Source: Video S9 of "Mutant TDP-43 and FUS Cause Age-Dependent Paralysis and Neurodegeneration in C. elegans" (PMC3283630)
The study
The authors made transgenic C. elegans that express full-length, untagged human TDP-43 or FUS, wild type or ALS-linked mutant, in the worm's 26 GABAergic motor neurons. They compare the movement and motor neurons of these strains with controls, on solid plates and in liquid culture.

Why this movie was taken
It belongs to the liquid culture motility assay, in which each strain is filmed at time 0 and again after 6 hours. This one shows N2 worms, the non-transgenic wild-type control, at time 0. Age-synchronised young adults were put in 96-well plates (20 µl and 20-30 worms per well) at 20°C. Single panel, greyscale, through a stereomicroscope; no fluorescent marker or colour code. The methods give a camera rate of 300 frames per second, but whether the 299 frames of this file keep that timing is unsure. No clock or scale bar is printed.

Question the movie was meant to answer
How do non-transgenic worms move at the start of the liquid culture assay, as a baseline for comparison with later times and with the other strains?

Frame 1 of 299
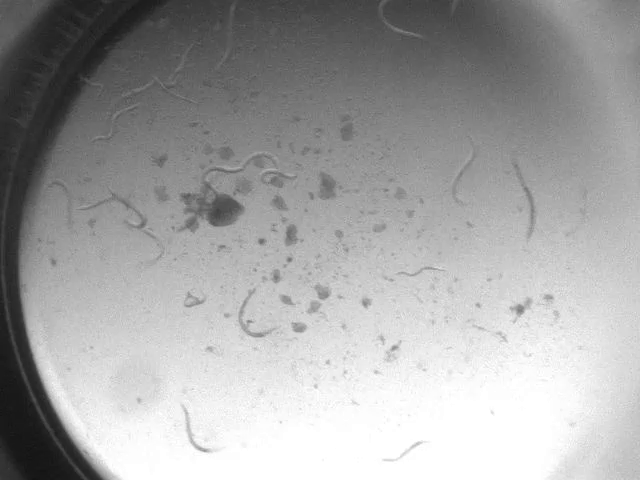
These are wild-type adult *C. elegans* suspended in liquid, where the nerve cord and body-wall muscle drive swimming, a series of alternating whole-body bends. From other work, cholinergic motor neurons contract muscle on one side while also exciting GABAergic DD and VD neurons, which relax the opposite side. Stretch feedback carries each bend along the body. In water, where resistance is low, adults typically make shallow C-shaped bends at about 2 per second, against slower S-shaped waves when crawling on agar.

The 26 GABAergic neurons comprise these 19 D-type cells plus RMEs, AVL, DVB and RIS. They are where the study's other strains express TDP-43 or FUS; N2 carries no transgene, so its inhibitory circuit should be intact and sets the baseline for vigour before six hours of swimming.

The worms are caught in different postures: one below the large clump holds a deep C, others form gentle arcs or S-like waves, one is nearly straight, and a few overlap. This variety fits animals bending out of step with one another, each paced by its own nervous system, and none looks obviously rigid and shrunken. A single frame cannot show beating, however, so rate and coordination remain to be seen. The dark clumps are probably carried-over bacterial food or debris.

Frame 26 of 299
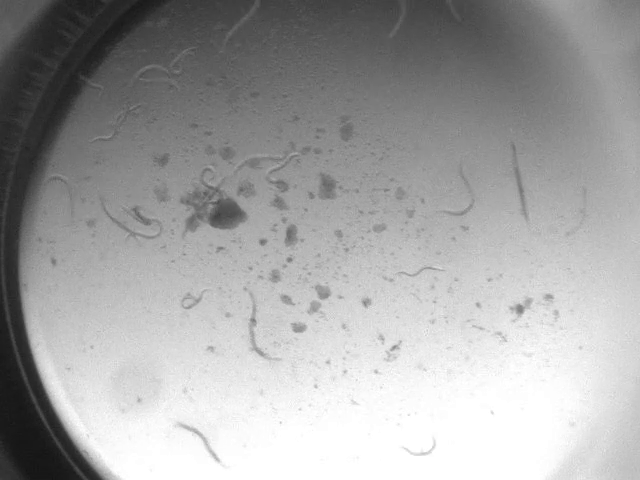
The worms are swimming vigorously, and most switch repeatedly between opposite body bends, as expected when excitation and cross-inhibition alternate between dorsal and ventral muscle. The worm near the lower-left wall bends one way, reverses and returns in about 14 frames. The left-wall, lower-right and mid-right worms keep similar periods, roughly 12-16 frames, but differ in phase, supporting independent pacing. The worm below the clump is slower: it passes from its deep C through an S into the opposite C, holds it, then straightens. The S suggests the bend travels along the body rather than all muscles switching at once.

At 300 frames per second, 14 frames would mean over 20 cycles per second, far above known swimming rates; playback near 25-30 would fit about 2 per second.

Not all beat steadily: the far-right worm bends both ways, then lies almost straight from about frame 17, a short pause. The thin S-shaped worm at centre-right barely changes, and the small looped one only partly uncurls. They could be smaller, pausing or touching the bottom. The worm entangled with the clump bends strongly and probably tugs it, as the clump shifts slightly.

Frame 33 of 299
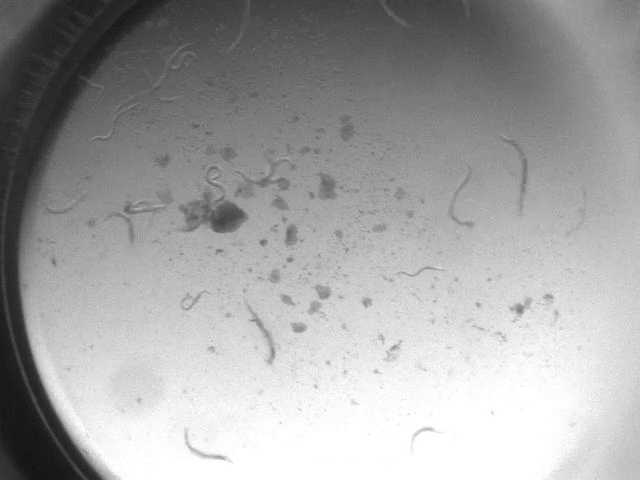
Most worms complete about half a swimming beat here, each driving its body from one bend into the opposite one. The lower-right worm flips from a U to an arch and the worm at the left wall does the reverse, so seven frames per half-beat supports the earlier period of about 14.

The straight worm at far right ends its pause and shows how a bend forms: one end curls first while the rest is still straight, then the curve deepens. This supports a travelling bend, with excitation and cross-inhibition probably recruited segment by segment through stretch feedback. I cannot tell whether that end is the head.

The worm caught in the clump tightens its hook into a loop, probably bending against a partial anchor. The thin S-shaped and small looped worms again hardly change, so even this control well includes weak or paused swimmers.

Every third frame nearly repeats the one before it, so only about two frames in three carry new positions, and speed within a beat is unreliable.

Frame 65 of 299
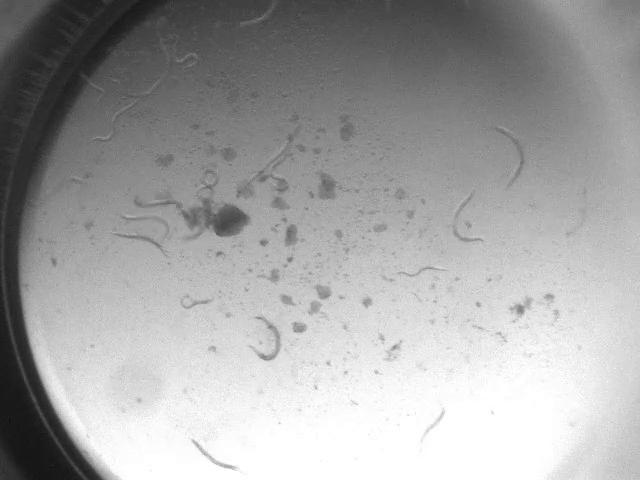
The swimming circuit keeps cycling without visible loss of vigour. Over roughly two and a half beats, the lower-left and lower-right worms reverse bend with a period of about 13-15 frames, and the worm at far right swings from one C to the opposite within about five frames. The free swimmers advance only about a quarter to a third of a body length meanwhile, so each beat yields little travel. The far-right worm moves toward the end where its bends begin, which is therefore its leading end and probably its head.

The large worm below the clump now completes a full cycle: deep C, S, shallower opposite C, near-straight, then deep C again in about 27 frames, half its neighbours' rate. Its intermediate S again favours a travelling bend. Both directions work, so alternation is intact but slow and lopsided; a heavier, egg-filled body, attached debris or a turning bias could explain this.

The worm in the clump keeps its loop and seems to coil further, while a thin process beneath swings back and forth, probably its other end or a second trapped worm. The small looped worm slowly straightens only its free end, so it is weakly active rather than immobile; the thin S-shaped worm remains still.

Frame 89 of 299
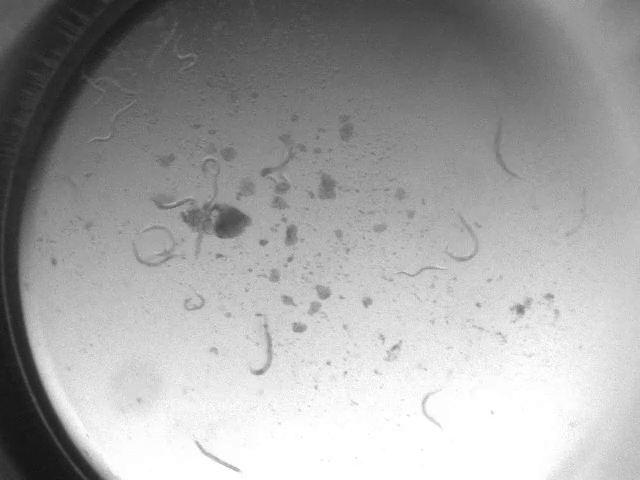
The swimming rhythm mostly holds steady. The left-wall, lower-right and upper-right worms each return to a similar posture after about 12-15 frames, which fits the earlier period, so their muscles still alternate without visible fatigue. The lower-left worm slackens instead: it lies almost straight for about ten frames, and its next deep bend comes some 22 frames after the last.

The large worm below the clump repeats its slow cycle from deep C to opposite C and back toward the first bend. Its lower end reverses while the rest keeps the old curve, and now hooks first after straightening. Bends therefore seem to start there, so it is the head if the worm is swimming forward, or the tail if it is backing up.

The worm held in the clump opens its tight loop into a hook, so its coil was reversible rather than a fixed contracture. The process beneath swings faster than the loop opens, which favours a second worm but does not prove it. Just beside the clump, two worms beat across each other and momentarily outline a near-ring without locking together.

The small looped worm curls up again, reversing its earlier partial straightening, and the thin S-shaped worm still hardly moves.

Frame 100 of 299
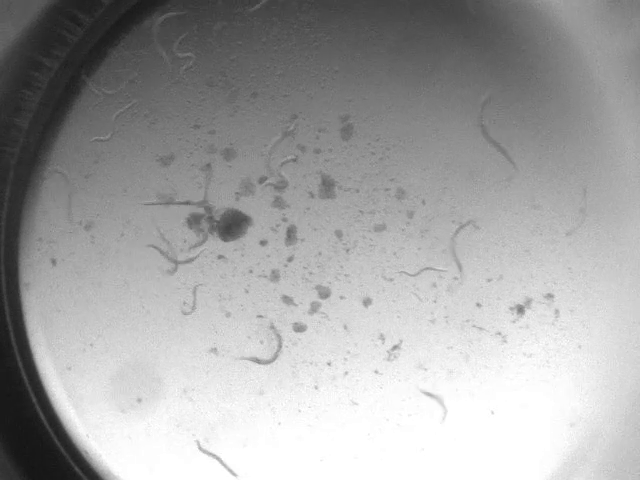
The large worm below the clump now shows its bend travelling. Its curve first sits at the lower end as a hook, then moves into mid-body while that end straightens and swings outward and the upper body is drawn into the arc. This strengthens the case for bends starting at the lower end, with stretch feedback recruiting the neighbouring muscle. That end thins to a fine point as it swings out, more like a tail than a head, so the worm may be swimming backward, which could also explain its slower beat.

The lower-right worm passes from one C through near-straight to the opposite arch in about seven frames, so the faster rhythm persists.

At the clump, the upper hook straightens, the body extending to the left goes from curved to straight, and the process beneath bends sideways. These changes suggest more than one trapped animal, though their connections are hidden. The debris also stretches into two lobes joined by a narrow neck, probably pulled by their muscles.

The small looped worm opens into a hook, farther than before, so its curling is slow but reversible. The thin S-shaped worm remains still.

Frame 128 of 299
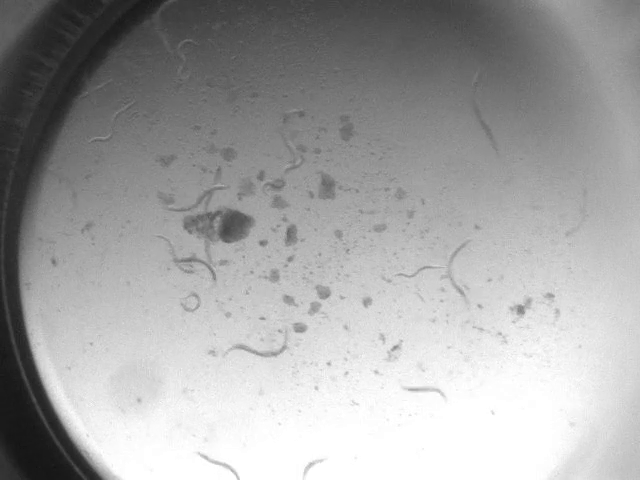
Most worms keep a steady swimming rhythm, while the large one below the clump breaks into what looks like a deep turn. The left-wall, mid-right and lower-right worms repeat their postures about every 12-15 frames, so they still show no fatigue; the lower-left worm takes about 20, still slower than before.

The large worm straightens, then curls into an almost closed loop, holds it for at least five frames and unrolls into a shallow wave lying at a new angle. In other work, omega turns combine strong contraction on one side, usually ventral, with relaxation of the other, and serve to reorient the animal. Here the curl begins at the tapered, tail-like end, so it only resembles such a head-led turn. It supports a turning bias over a mechanical limit, though the turn's side cannot be read.

At the clump, the left-hand worm now lies across the upright body with its own free end, so it is separate. The upright piece and lower process line up through the debris neck, which suggests one threaded worm. Near the end, however, another short body curls out beside the dark clump, so the upright piece may be a different animal.

The small worm opens, then slowly coils into a ring; the thin S-shaped worm barely moves.

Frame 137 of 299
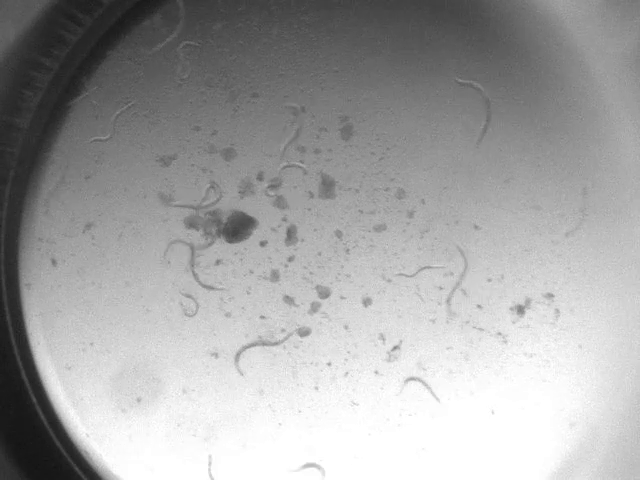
After its deep turn, the large worm below the clump resumes bending. Its left end hooks downward first, then the curve deepens and spreads into the neighbouring body while the opposite end's bend flattens. This again fits a wave passed along by local excitation and cross-inhibition. The left end tapers to a fine point, so it is probably the tail and the worm is probably still backing up.

The upright body above the clump stays nearly straight for about five frames, then folds rapidly into a loop as the process beneath the clump swings from straight to curved on the same side. Their timing matches, but a separate short body shows beside the dark clump until about frame 132, so the loop may belong to a second worm. The debris lobes pull apart, probably under muscle force.

Free swimmers keep pace: the lower-right worm goes from U through near-straight to arch in about six frames, and the upper-right and mid-right worms also reverse their bends. The small worm uncoils from ring to hook, whereas the thin S-shaped worm and another near the upper-left wall barely move, so quiet individuals persist even in this baseline.

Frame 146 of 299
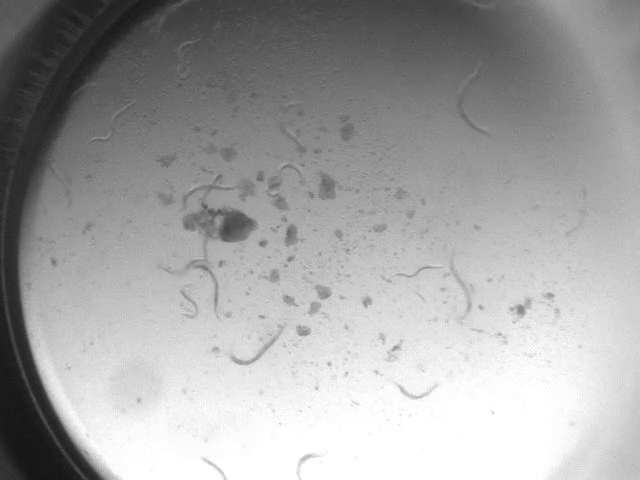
Most free swimmers reverse their bends within this interval, so motor drive still alternates between the two body sides. The lower-right worm goes from arch through nearly straight to U, and the upper-right worm flips its C, both within the established half-beat.

The large worm below the clump reverses too. Its left end unhooks first, swings outward and then turns upward, while the body behind it still holds the older curve. By the end, most of the body has joined the new U. This again fits a wave that starts at that tapered, tail-like end and spreads by stretch feedback. The reversal takes about nine frames, faster than its earlier cycles, so its slowness was probably a behavioural state rather than a fixed defect.

At the clump, the upper loop opens to a straight piece as the lower process also straightens. A separate tip rises beside the dark clump around frame 141, in line with the process, so the threaded worm and the looped one are probably different animals that moved at the same time. A gap opens in the debris neck, probably from the threaded worm's pulling.

The small worm loosens from a hook into an S; the thin S-shaped worm stays nearly still.

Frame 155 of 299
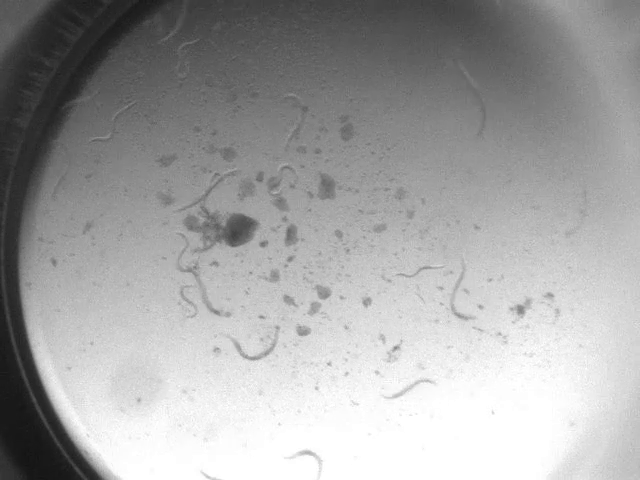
The swimming wave becomes clearer in several free worms, as new bends start at one end while older ones still occupy the rest of the body. The lower-right worm goes from U to a full arch by about frame 152, then takes an S shape as its left end begins the next reversal. The upper-right worm first hooks its upper end, then its curve spreads into mid-body. Both fit segment-by-segment excitation and cross-inhibition, probably linked by stretch feedback.

The large worm below the clump first deepens its U for about five frames, then its left end swings outward while the main bend persists. The next half-cycle thus begins at the same end as before.

At the clump, the lower process swings sideways while the small bend at the top of the upright body hardly changes. A short tip shows briefly beside the dark clump, in line with the process. The upright body and the process are therefore probably two worms with separate rhythms. The debris gap closes again, so it was only a temporary deformation.

The thin S-shaped worm remains still.

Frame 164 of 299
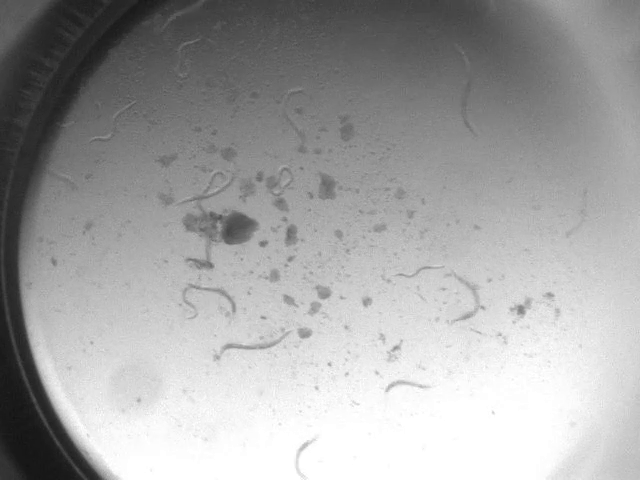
The swimming circuit still alternates fully in the free worms. The mid-right worm swings from one C to the opposite, and the lower-right worm passes from a shallow S through a U to an arch within nine frames, its left end turning down first, so the travelling bend and the earlier beat period both hold.

The large worm below the clump hooks its left end downward, but behind it the old U merely flattens and the posture then barely changes for about four frames. The new bend starts at the usual end but has not yet spread; probably this is one of its slow, lopsided half-cycles again.

Beneath the clump, the two worms that had been crossing separate. One of them folds sharply on itself at the tip of the threaded process, carrying dark debris, while the process swings back to straight. It is a free neighbour, not part of the threaded worm. The other keeps beating just below.

The worm above the clump bends its upper part into a loop, and a worm beside the debris to the right of the clump closes almost into a ring. The small looped worm keeps the S it had opened into; the thin S-shaped worm stays still.

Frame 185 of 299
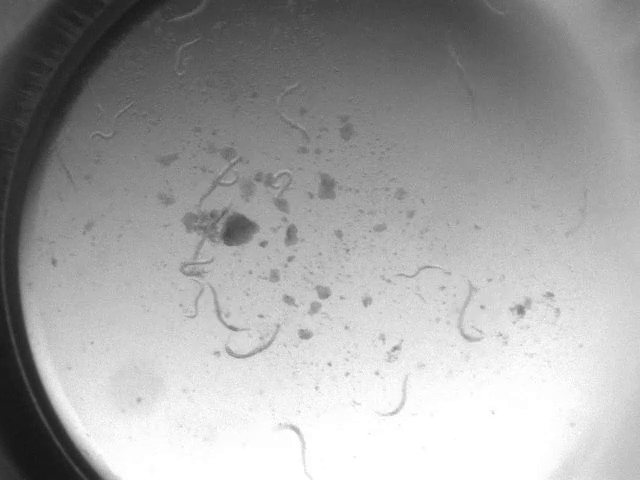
The large worm below the clump abandons its half-started stroke. Its downward hook at the left end never spreads: it nearly straightens over about 11 frames, then that end curls upward and the curve deepens into the same-side U as before, with no full opposite bend between. The expected reversal therefore failed to propagate. Because this worm completed full alternation earlier, a temporary lapse in motor drive is likelier than lost inhibition.

Its free neighbours keep swimming: the lower-right worm goes from arch to U and back to arch about 14 frames later, and the bottom-edge and mid-right worms also reverse repeatedly, still without visible fatigue.

At the clump, the threaded worm shows itself: a thin body runs obliquely through the debris neck, its upper tip beside the dark clump and its lower part forming the process. Both ends curl at about frame 171, then the lower end sweeps aside and back. The two pale bodies above are other animals, and so is the debris-laden worm beneath, which opens and refolds into a hook.

The worm in a ring to the right of the clump slowly loosens. The small looped worm lengthens into a shallower S; the thin S-shaped worm stays still.

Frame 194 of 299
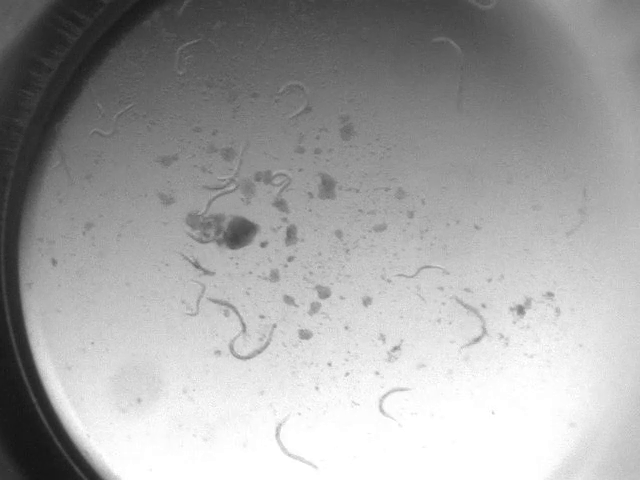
The threaded worm bends on both sides of the debris neck. Its upper tip stands clear beside the dark clump at first, then folds away as the process beneath sweeps aside and curls up against the clump's underside, and the debris deforms with it. Both ends bend within one stroke, so a single animal is moving its muscle against an anchor. Below it, the debris-laden worm unfolds from its hook into a slanting body and folds again, still clear of that process, and the S-shaped body above the clump is another neighbour.

The large worm below the clump still gives no opposite stroke. It deepens its U as its left end curls upward, probably because drive to one side persists there. Its neighbour, whose tip meets that end, meanwhile reverses its own bend, so the two are not sharing a rhythm.

The lower-right, bottom-edge and mid-right worms also reverse within these nine frames, passing through near-straight or shallow S postures, so alternation remains brisk. The thin S-shaped worm stays still.

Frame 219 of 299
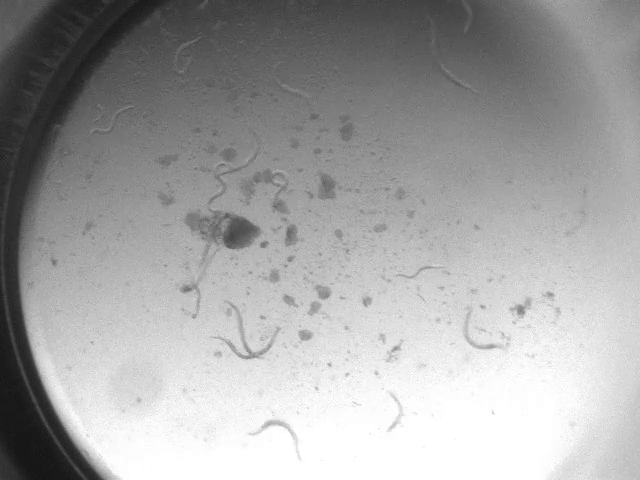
The large worm below the clump now drops out of swimming: its curled left end opens within about four frames, then its U stays nearly fixed for some 18 frames, longer than a full beat of its neighbours, while the thin left tip drifts outward. Its motor circuit is probably holding its pattern of excitation instead of alternating, as in a temporary behavioural pause. Earlier full reversals make lasting loss of inhibition unlikely.

The adjacent worm keeps beating across it, going from arch through the opposite curve and back to arch in about 14 frames. Contact therefore neither stops that rhythm nor restarts the paused one. The lower-right, bottom-edge and mid-right worms also still alternate at about this pace.

The process beneath the clump curls, extends, curls and extends again over about 17 frames, so anchoring has not abolished the threaded worm's rhythm. The S-shaped worm above changes much more slowly.

The debris-laden worm unfolds, loops around the process's tip and comes to rest against the upper end of the small looped worm, where it keeps bending. That small worm holds a hooked S with little movement of its own, and the thin S-shaped worm remains still.

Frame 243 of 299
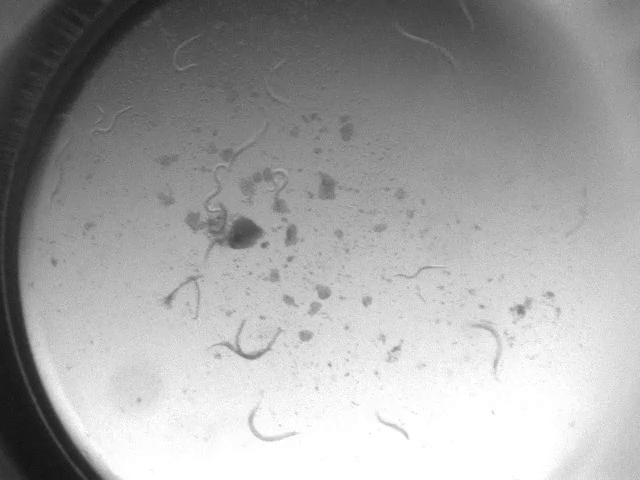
The anchored worm's rhythm persists while it is held. One tip shows beside the dark clump and the rest continues through the neck as the process beneath, whose end curls and extends again over about 16 frames. The slow S-shaped worm above hooks beside it and barely changes.

The large worm below the clump keeps its mid-body bend, extending its lapse to over 40 frames, but it is not frozen. Its left end bends slowly the opposite way, so the U becomes an S at a small fraction of swimming speed. That end is drawn out to a fine point, so it is probably the tail. Its motor circuit probably still relays a bend, but very slowly; the cause is unseen. The worm crossing it now takes about 16 frames to pass from arch through near-straight to the opposite curve, roughly twice its earlier half-beat. That may be a spontaneous slowing or a delayed effect of contact.

Free worms do not share this change: the lower-right and bottom-edge worms complete full cycles in about 15-16 frames, so there is no clear fatigue. The debris-laden worm likewise folds and opens repeatedly against the small worm, which stays mostly passive.

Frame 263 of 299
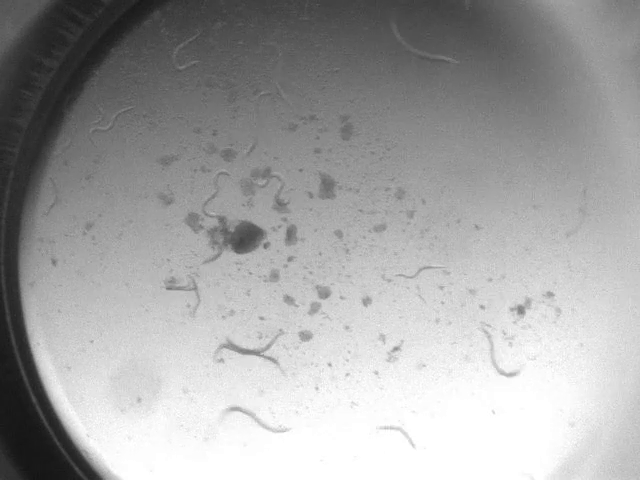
The beating worm below the clump regains its faster rhythm while the animal it crosses stays out of step. The beating worm goes from U through nearly straight to an arch, then back to a U in about 14 frames, so its earlier slowing was temporary and contact did not suppress alternation. Their overlap now separates: the other body is a shallow S whose thin left end has turned fully down. Its bend deepens there over some 20 frames, a creeping change rather than a swimming stroke.

The lower process at the clump swings aside, straightens downward and swings aside again in about 15 frames. The body in the neck straightens with it, supporting one threaded worm.

The lower-right and bottom-edge worms still cycle in roughly 14-16 frames, without visible fatigue. The debris-laden worm below the clump coils, springs open to nearly straight and folds again across the small worm, which hardly moves itself. The worm beside the debris to the right of the clump opens slowly from a loop into several bends, arguing against fixed contracture. The thin S-shaped worm remains still.

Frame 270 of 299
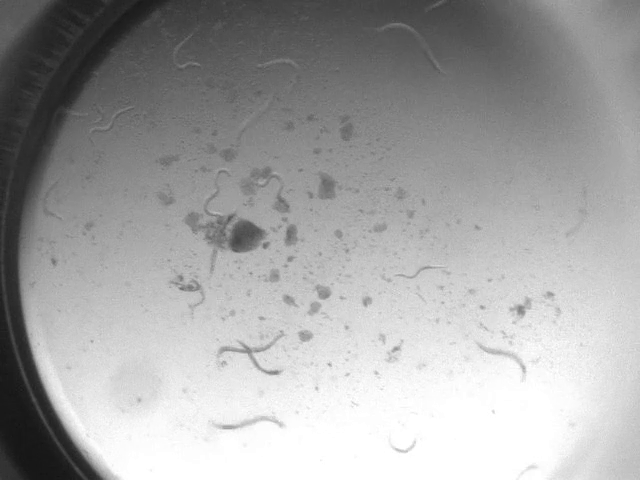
The free swimmers complete another half-beat, and the lower-left worm, which entered earlier from the bottom edge, shows clearly how the bend travels. Its crest begins near the left end, deepens into a mid-body arch, then moves toward the right end while the left end swings outward. This fits local excitation and cross-inhibition passed along the body. The lower-right worm goes from U to arch over the same seven frames, and the bottom-edge worm from a shallow arch to a U, so the period remains about 14-16 frames.

Below the clump, the beating worm passes from arch through nearly straight to a U, its right end turning up, while the worm it crosses keeps its shallow S. Their motor states remain independent despite contact.

The threaded worm swings its lower end from a sideways slant to straight down. Its upper end tilts out of the neck as a gap opens beside the dark clump, which probably means its muscles are levering the debris apart. The debris-laden worm stays folded beside the small worm, and neither moves much. The S-shaped worm above the clump and the thin S-shaped worm barely move.

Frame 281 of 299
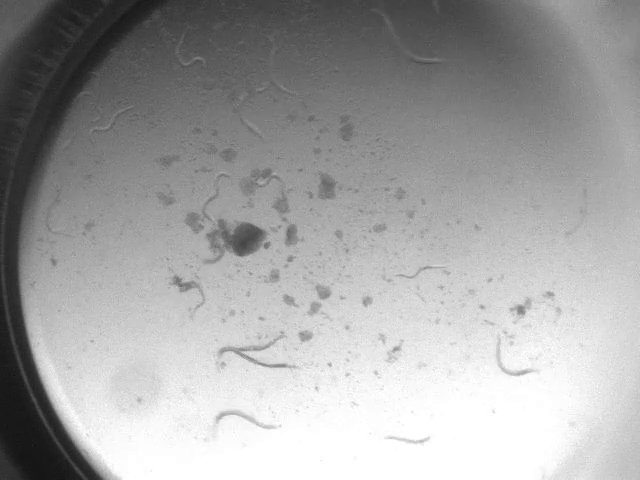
The threaded worm contracts strongly against its anchor. Its upper end juts out of the debris until about frame 274, then folds away as the lower end slants aside, and by frame 281 that end has curled into a hook beneath the clump. Both ends bend within the same stroke, again favouring one animal. The loose debris is drawn together and separates from its outer lobe, probably pulled by this body-wall muscle force. The S-shaped worm above moves little, though its lowest bend straightens toward the debris.

Below the clump, the beating worm curls into a U and then straightens by about frame 275, but stays nearly straight to the end without reaching the opposite arch. That resembles its earlier transient slowing; the slow worm beside it still holds its shallow S.

Free swimmers remain brisk. The lower-right and upper-right worms go from arch to U, and the lower-left worm passes a trough toward its right end while a new crest forms at the left, confirming a travelling bend. The debris-laden worm stays folded, a rest after its earlier beating, and the thin S-shaped worm remains still.

